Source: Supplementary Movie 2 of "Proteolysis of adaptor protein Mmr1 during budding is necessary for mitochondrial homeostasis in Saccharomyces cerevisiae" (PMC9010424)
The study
In budding yeast (Saccharomyces cerevisiae), mitochondria are carried into the growing bud along actin cables by the motor protein Myo2, linked to it by the adaptor protein Mmr1. The authors study how Mmr1 is regulated and what two redundant ubiquitin ligases, Dma1 and Dma2, do in mitochondrial inheritance.

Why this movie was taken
It is the mutant half of a pair of live recordings; Supplementary Movie 1 is the wild-type counterpart. The cells here (strain YTK5341) lack both DMA1 and DMA2. They express Mt-GFP, a GFP carrying a mitochondrial targeting sequence, so the bright signal reports mitochondria; no other structure is labelled. Cells were grown to log phase in synthetic complete medium and filmed repeatedly in a glass-base dish at room temperature by fluorescence microscopy. Single small greyscale panel, 52 frames. No clock, frame interval or scale bar is given, and mother and bud are not labelled in the frames.

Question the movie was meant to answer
In cells without Dma1 and Dma2, how do the position and shape of mitochondria change over time as a cell buds?

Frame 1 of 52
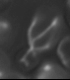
This budding yeast cell is already sharing its mitochondria with its bud. The mother probably fills the upper, larger part of the central cell, where three Mt-GFP-labelled tubules converge on a junction near the presumed bud neck. From there one thin tubule continues into the smaller, faintly outlined compartment below, probably the bud, and forks near its far side, while a short, fainter branch lies just inside. The smooth, branched tubules suggest a fused, connected network rather than fragments.

From other work, Myo2 walks along formin-built actin cables toward the bud, pulling mitochondria through its adaptor Mmr1, while cortical anchors keep a share in the mother. A straight tubule spanning the neck, with the other branches gathered behind it, fits pulling from the bud side, though motor, adaptor and actin are all unlabelled here.

Delivery must also end: for vacuoles, Dma1 and Dma2 help release cargo from Myo2 by promoting breakdown of the adaptor Vac17. The movie probes whether mitochondria need a similar release. If Mmr1 persists without these ligases, pulling might continue and mitochondria stay at Myo2-rich sites, first the bud tip and later the neck. At this moment inheritance has begun normally enough, with mitochondria in both compartments, so losing both ligases has not blocked entry.

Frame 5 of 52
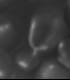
The bud has gathered its mitochondria at the cortex farthest from the neck, and they no longer visibly connect to the mother's network. The tubule that spanned the neck first lay along the bud's side, then lost its visible bridge and shortened into a compact, bright bar near the bud tip. Myo2 probably holds it there through Mmr1, since both concentrate at the growing tip in other work. Fission by Dnm1 could have cut the bridge, though it may simply have left focus. Wild-type buds also collect mitochondria at the tip at this stage, so this is not yet a mutant defect; the test is whether they leave later.

The mother's network remodels too: its diagonal tubule broke midway, probably by fission, and the neck-side stub drew back into the side tubule. A short branch from the junction now points into the bud, perhaps a second delivery, though it faded and returned and has barely advanced.

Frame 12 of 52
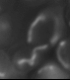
The bud is drawing in a second mitochondrial delivery, and the mother is giving up part of her network to it. The short branch at the junction, which I called barely advancing, lengthened through the neck, curved along the bud cortex and already by frame 8 met the mitochondria there, probably fusing with them into one forked network. The bridge then appeared broken just inside the bud at frame 10, but was continuous again a frame later, so a focus change or rapid fission and refusion are both possible.

The lasting change is in the mother: her side tubule has separated from the junction and its end has drawn back, leaving the neck-side piece joined to the bud instead. Fission at the junction under bud-directed Myo2 pull would explain this. The opposite tubule rejoined and parted again, so its earlier "break" may have been partly focus.

Bud mitochondria now span from neck to far cortex. Active import fits normal inheritance at this stage, so it does not yet test release.

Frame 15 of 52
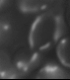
The bridge between mother and bud has come apart near the neck, leaving the bud with its own share of mitochondria. The connecting tubule first thinned to a strand, then showed a gap that was still there a frame later, though it did not widen. That sequence fits Dnm1-driven fission of a stretched tubule better than the earlier on-off breaks do, although a strand out of focus cannot be excluded, and ends that stay this close could easily rejoin. The neck-side piece stayed in the mother as a short rod, so my earlier reading that she was giving it up was premature. Her side tubule has also extended back toward the neck, showing that its retreat was reversible.

Inside the bud, the zigzag tubule straightened into an arc, then resolved into bright masses at the far cortex and a rod near the neck, joined at most by a faint link. Myo2 and Mmr1 probably hold the distal masses there, but wild-type buds also keep mitochondria at the tip during growth, so failed release remains untested.

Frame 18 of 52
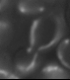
The bud and the mother are each knitting their mitochondria back into longer tubules, and the gap between them at the neck is closing again. The mother's short neck-side rod is continuous with her opposite side tubule by the next frame and stays so, as expected if outer- and inner-membrane fusion (Fzo1, Mgm1) rejoined them, though a middle stretch returning to focus would look similar. In the bud, the distal masses and the neck-side rod become one curved tubule. Its inner end then draws out into a thin strand that almost touches the mother's tubule, so the separation I attributed to fission is not clearly lasting.

The mother's other side tubule now reaches the neck and ends in a small knob at the bud's edge, possibly the start of another Myo2-driven delivery. The bud's far-cortex mass dims only in the last frame, which could be spreading along the tubule or defocus, so it is not yet evidence of release from the tip.

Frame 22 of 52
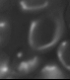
The bud has probably received a small, separate piece of mitochondrion from the mother. The knob at the end of her side tubule fades while the bud is out of focus, then a lone Mt-GFP dot appears farther along the bud cortex and moves on, away from the neck. If it is the same piece, Dnm1 could have pinched it off under Myo2 pull, though a bud fragment coming into focus would look similar.

The mother's side tubule draws back from the bud and curves beneath her to meet the opposite one, making a nearly continuous U beside the neck. They have probably fused, leaving her share as one tubule lining her cortex.

The bud's main mitochondrion pulls its inner strand back and thickens at the far cortex. The neck gap I described as closing has widened instead, favouring real separation. Mitochondria remaining at the far cortex fit continued Myo2–Mmr1 tethering, but the bud may still be growing, so failed release is not yet shown.

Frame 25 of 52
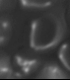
The bud is reorganising its mitochondria into one branched network and has probably taken the lone piece into it. By frame 23 the isolated Mt-GFP dot is gone, and an arm of the main mass reaches its former place and stays there. Fzo1- and Mgm1-driven fusion would explain this, although an out-of-focus link could have joined them all along. The compact mass then opens into changing branches, ending as three arms with a bright knob on one. Such rapid reshaping suggests that pulling, fusion and fission all remain active without Dma1 and Dma2.

One bud arm briefly points toward the mother's tubule at the neck, then is lost from view without a clear connection. The mother's U is now continuous, with a sharp bend near the neck, perhaps where her cortex or neck-directed pull holds it.

The bud's network now spreads through its interior, which weakens my reading of steady tethering at the far cortex. With bud stage unknown, this shows neither normal nor failed release.

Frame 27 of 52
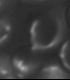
The bud is gathering its mitochondria away from the neck, toward its distal end. The three-armed network folds up within one frame into two bright masses with a hazier part beside them, then becomes a compact zigzag. At frames 26 and 27 almost none of the bud's Mt-GFP signal is left in the third nearest the neck, and by frame 27 more than half lies in the outermost third. The arm toward the mother's side fades to a faint haze, so it has either retracted or left the focal plane. The spreading was therefore brief, and I would not count it as release from Myo2. Gathering again at the distal end fits Myo2 and Mmr1 still holding these mitochondria, but tip accumulation is also part of normal inheritance [PMC5766657], so retention is suggested rather than shown.

Meanwhile the mother's tubule is being drawn out at the neck, perhaps the start of another delivery. The sharp bend in her U becomes a short spur directed toward the bud at frame 26 and is still there at frame 27, while the side tubule above it bows and dims. Myo2 pulling on that corner through Mmr1 would make such a spur, but so would a branch coming into focus or a cortical attachment. It has not visibly reached the bud's mitochondria.

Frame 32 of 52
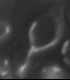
The bud packs its mitochondria into one dense clump at its distal end, and then mother and bud rejoin their mitochondria through the neck. Over frames 28 to 30 the zigzag closes up into a bright mass with almost nothing near the neck and about two thirds of the bud's signal in its outermost third. Continued gripping by Myo2 through undegraded Mmr1 would pile mitochondria up this way, and stacking at the bud tip is reported for cells lacking Dma1 and Dma2 [PMC9173699], although one passing clump could also come from folding or fusion.

The mother's spur was the start of the new connection, which supports my delivery reading over a static cortical attachment. It rounds into a knob, lengthens into the bud at frame 30, and by frame 31 one unbroken tubule runs from her junction to the bud's mass. The mass shrinks as the bridge appears, so the bud may have paid out a tubule to meet the spur. The join falls between two frames, leaving each side's contribution unresolved.

By frame 32 the bud's mass has become a rod in line with the bridge, and the mother's side tubule runs straight into it, as if under tension. Her opposite tubule meets it at a slight notch, probably still connected. The earlier separation at the neck was therefore reversible, while the bud's brightest mitochondria remain distal.

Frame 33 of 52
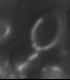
The connection between mother and bud pinches to a narrow waist at the neck, while the mother's two tubules again form one continuous U. At frame 32 her side tubule ran straight into the bud; now it curves along her cortex and joins the opposite tubule, which supports my reading that the notch was still a connection. The waist is no fainter than the thinnest parts of the bridge in the two frames before, so a thin link probably remains; Dnm1 may be constricting it, but a cut is not shown. Less pull from the bud would also let her tubule relax into this curve. The whole mother cell has shifted between these two frames, so some of the change may come from movement or focus.

The bud's mitochondria form a line from neck to distal cortex, with a second thin waist midway and a broad, bright distal end. The piece just inside the neck has thickened, and the bud's share of signal near the neck has risen while its distal share has fallen. The distal end still fits tethering through Myo2–Mmr1, but some material may already be moving toward the neck.

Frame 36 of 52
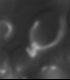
The bud has moved most of its visible mitochondria from the distal cortex to the neck, the late shift that failed release predicts. At frame 34 a bright wedge gathers beside the neck, with only a thin tubule still reaching the far cortex. By frame 35 that tubule has parted, probably by fission or by thinning out of view, leaving a small distal dot that dims but is still visible at frame 36. In three frames the third of the bud nearest the neck goes from holding about a third of its signal to holding about four fifths. The neck-side mass folds into two lobes, then a compact V joined to the mother's mitochondria, so the waist at frame 33 did not become a lasting separation.

In other work, Myo2 moves to the neck before cytokinesis, and in cells lacking Dma1 and Dma2 stacked mitochondria move back with it [PMC10887072]. Mitochondria still bound through persistent Mmr1 would be carried along in this way, and the mother's tubule also thickens on her side of the neck. Elastic recoil after loss of the distal tether could look similar, however. Whether the mass stays at the neck, and differs from wild type, remains to be tested.

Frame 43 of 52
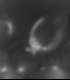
The cell is holding a dense cluster of mitochondria at the mother-bud neck, so the shift seen at frame 36 has lasted. The bud's V briefly closes into a loop against the mother's mitochondria, then reopens and flattens along the neck by frame 42, leaving two short stubs at frame 43. Meanwhile the mother's neck-side tubule thickens into a broad mass. Signal on her side rises as signal in the bud falls, with their sum roughly steady, so bud material has probably been crossing back rather than just folding in place. The exact line of the neck is not marked, which leaves the amount uncertain.

Persistence makes a passing recoil less likely and fits Myo2, relocated to the neck, gripping mitochondria on both sides through Mmr1 that was not removed. Bud stage, motor and adaptor remain unseen. The mother's opposite tubule dims where it meets the mass at frame 41 and recovers by the next frame, so this need not be fission.

The dot near the bud's far end brightens and persists. It lies inside the bud's faint outline, where the stretched tubule ended at frame 34, so a small part of the bud's share has probably stayed at the distal end while the rest moved to the neck.

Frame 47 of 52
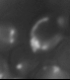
The cell is packing its neck mitochondria into a tighter cluster on the mother's side, leaving few visible in the bud. The bud's two stubs become one by frame 44, which thins at frames 45 and 46 and shortens to a blunt point by frame 47. The mass on the mother's side meanwhile grows brighter and more compact, gaining much of what the bud side loses. The bud's stub has probably been drawn into it, though tilting out of focus would also shorten it.

Gathering for this long at one site fits sustained pulling or holding by neck-localised Myo2 through Mmr1 that was not removed, and makes simple recoil less likely. Because the mass now lies mostly on the mother's side, much of the bud's share appears to be going back. Mitochondria that return to the neck in cells without Dma1 and Dma2 are sometimes sorted into the mother [PMC10887072].

The mother's opposite tubule thins where it meets the mass but stays visibly connected to it, so there is no clear sign of fission there. The distal dot persists inside the bud, so not all its mitochondria followed the neck.

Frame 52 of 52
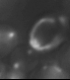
The mother now holds nearly all the mitochondria visible near the neck, while a small piece separates on the bud side. The blunt stub shrinks to a thin spur by frame 49, then a faint dot that stays near the neck as a gap opens by frame 52. Dnm1-driven fission fits this sequence; closure of the neck at cytokinesis could also sever it, but no septum is visible. I earlier suggested the stub was drawn into the mother's mass, but this dot means not all of it was. The mother's mass flattens along her cortex and runs continuously into the opposite tubule.

Over the movie, bud mitochondria spread briefly, stacked at the distal end, then came back to the neck and largely into the mother, as expected if undegraded Mmr1 kept them on Myo2 as it moved from tip to neck. With motor and adaptor unlabelled, that remains an inference. The bud ends with roughly a fifth of the signal it held at its fullest, mostly in the persistent distal dot. In the companion wild-type movie the bud also gathers mitochondria first distally and later in a bright knob at the neck, but a tubule still runs from that knob to the far cortex and the bud keeps its share. What looks abnormal here is thus the bud's loss, more than the visit to the neck itself.

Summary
In budding yeast, Myo2 hauls mitochondria along actin cables into the bud through Mmr1, while fusion and fission remodel the network. With no clock, times are frame numbers. At frame 1 a tubule already ran from the mother's network into the presumed bud. By frame 5 bud mitochondria had gathered distally, and a second delivery joined them by frame 8. The bridge at the neck parted around frame 14 and rejoined visibly by frame 31, while the mother's share settled into a cortical U. The bud's network opened around frames 23–25, then packed into a dense clump at the distal end by frames 28–30. Between frames 33 and 36 most visible bud mitochondria moved to the neck. They stayed clustered there, increasingly on the mother's side. By frame 52 a bright mass lay in the mother, with a small dot across the neck, a second dot at the bud's far end and about a fifth of the bud's earlier signal left in it. Movement from tip to neck fits mitochondria that stay bound to Myo2.

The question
Largely answered for this cell. Without Dma1 and Dma2, mitochondria enter the bud, stack at its distal end (frames 26–30), then shift to the neck (frames 34–36). There they change from tubules into a dense, folded mass that ends in the mother, whose remaining share stays tubular. This matches the tip stacking and back movement with Myo2 reported for this mutant [PMC9173699], where Dma1 and Dma2 would normally promote Mmr1 breakdown. In the wild-type companion movie the bud's mitochondria also collect distally, and later form a bright knob at the neck, but a tubule still spans from there to the far cortex and the bud's signal grows. In other work, some residual Mmr1 normally anchors one tubule end at the neck [PMC10887072]. Position at tip or neck alone therefore does not mark the mutant; clumping and loss from the bud set it apart. This is one cell per genotype in one focal plane, without markers for Mmr1, Myo2 or bud stage.

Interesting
First, mitochondria return from bud to mother. Bud signal falls by 70–80% from frame 30 to 47 as the mother's neck side gains a similar amount, wherever the neck line is drawn within reason. This is difficult to explain by focus or bunching alone. Sorting of returned mitochondria into the mother, leaving the daughter short, is known to happen sometimes in this mutant [PMC10887072]. Photoconverting bud mitochondria and imaging in three dimensions would measure the transfer.

Second, the shift to the neck takes only about three frames (33–36), and a dot is left behind inside the bud's far end. This could mean rapid transport by relocating Myo2, or recoil after a distal tether breaks. The shift is clear; its cause is not, and the whole cell moved between frames 32 and 33. Imaging Myo2 and Mmr1 together with Mt-GFP, or depolymerising actin just beforehand, would separate these.

Third, the network appears to part and rejoin across the neck (apart at frames 14–30, joined from frame 31), so content may mix between mother and bud well after the first delivery. I am fairly confident about the frame 31 join, less so about the cut. Photobleaching one side, with and without Dnm1, would test continuity and fission.

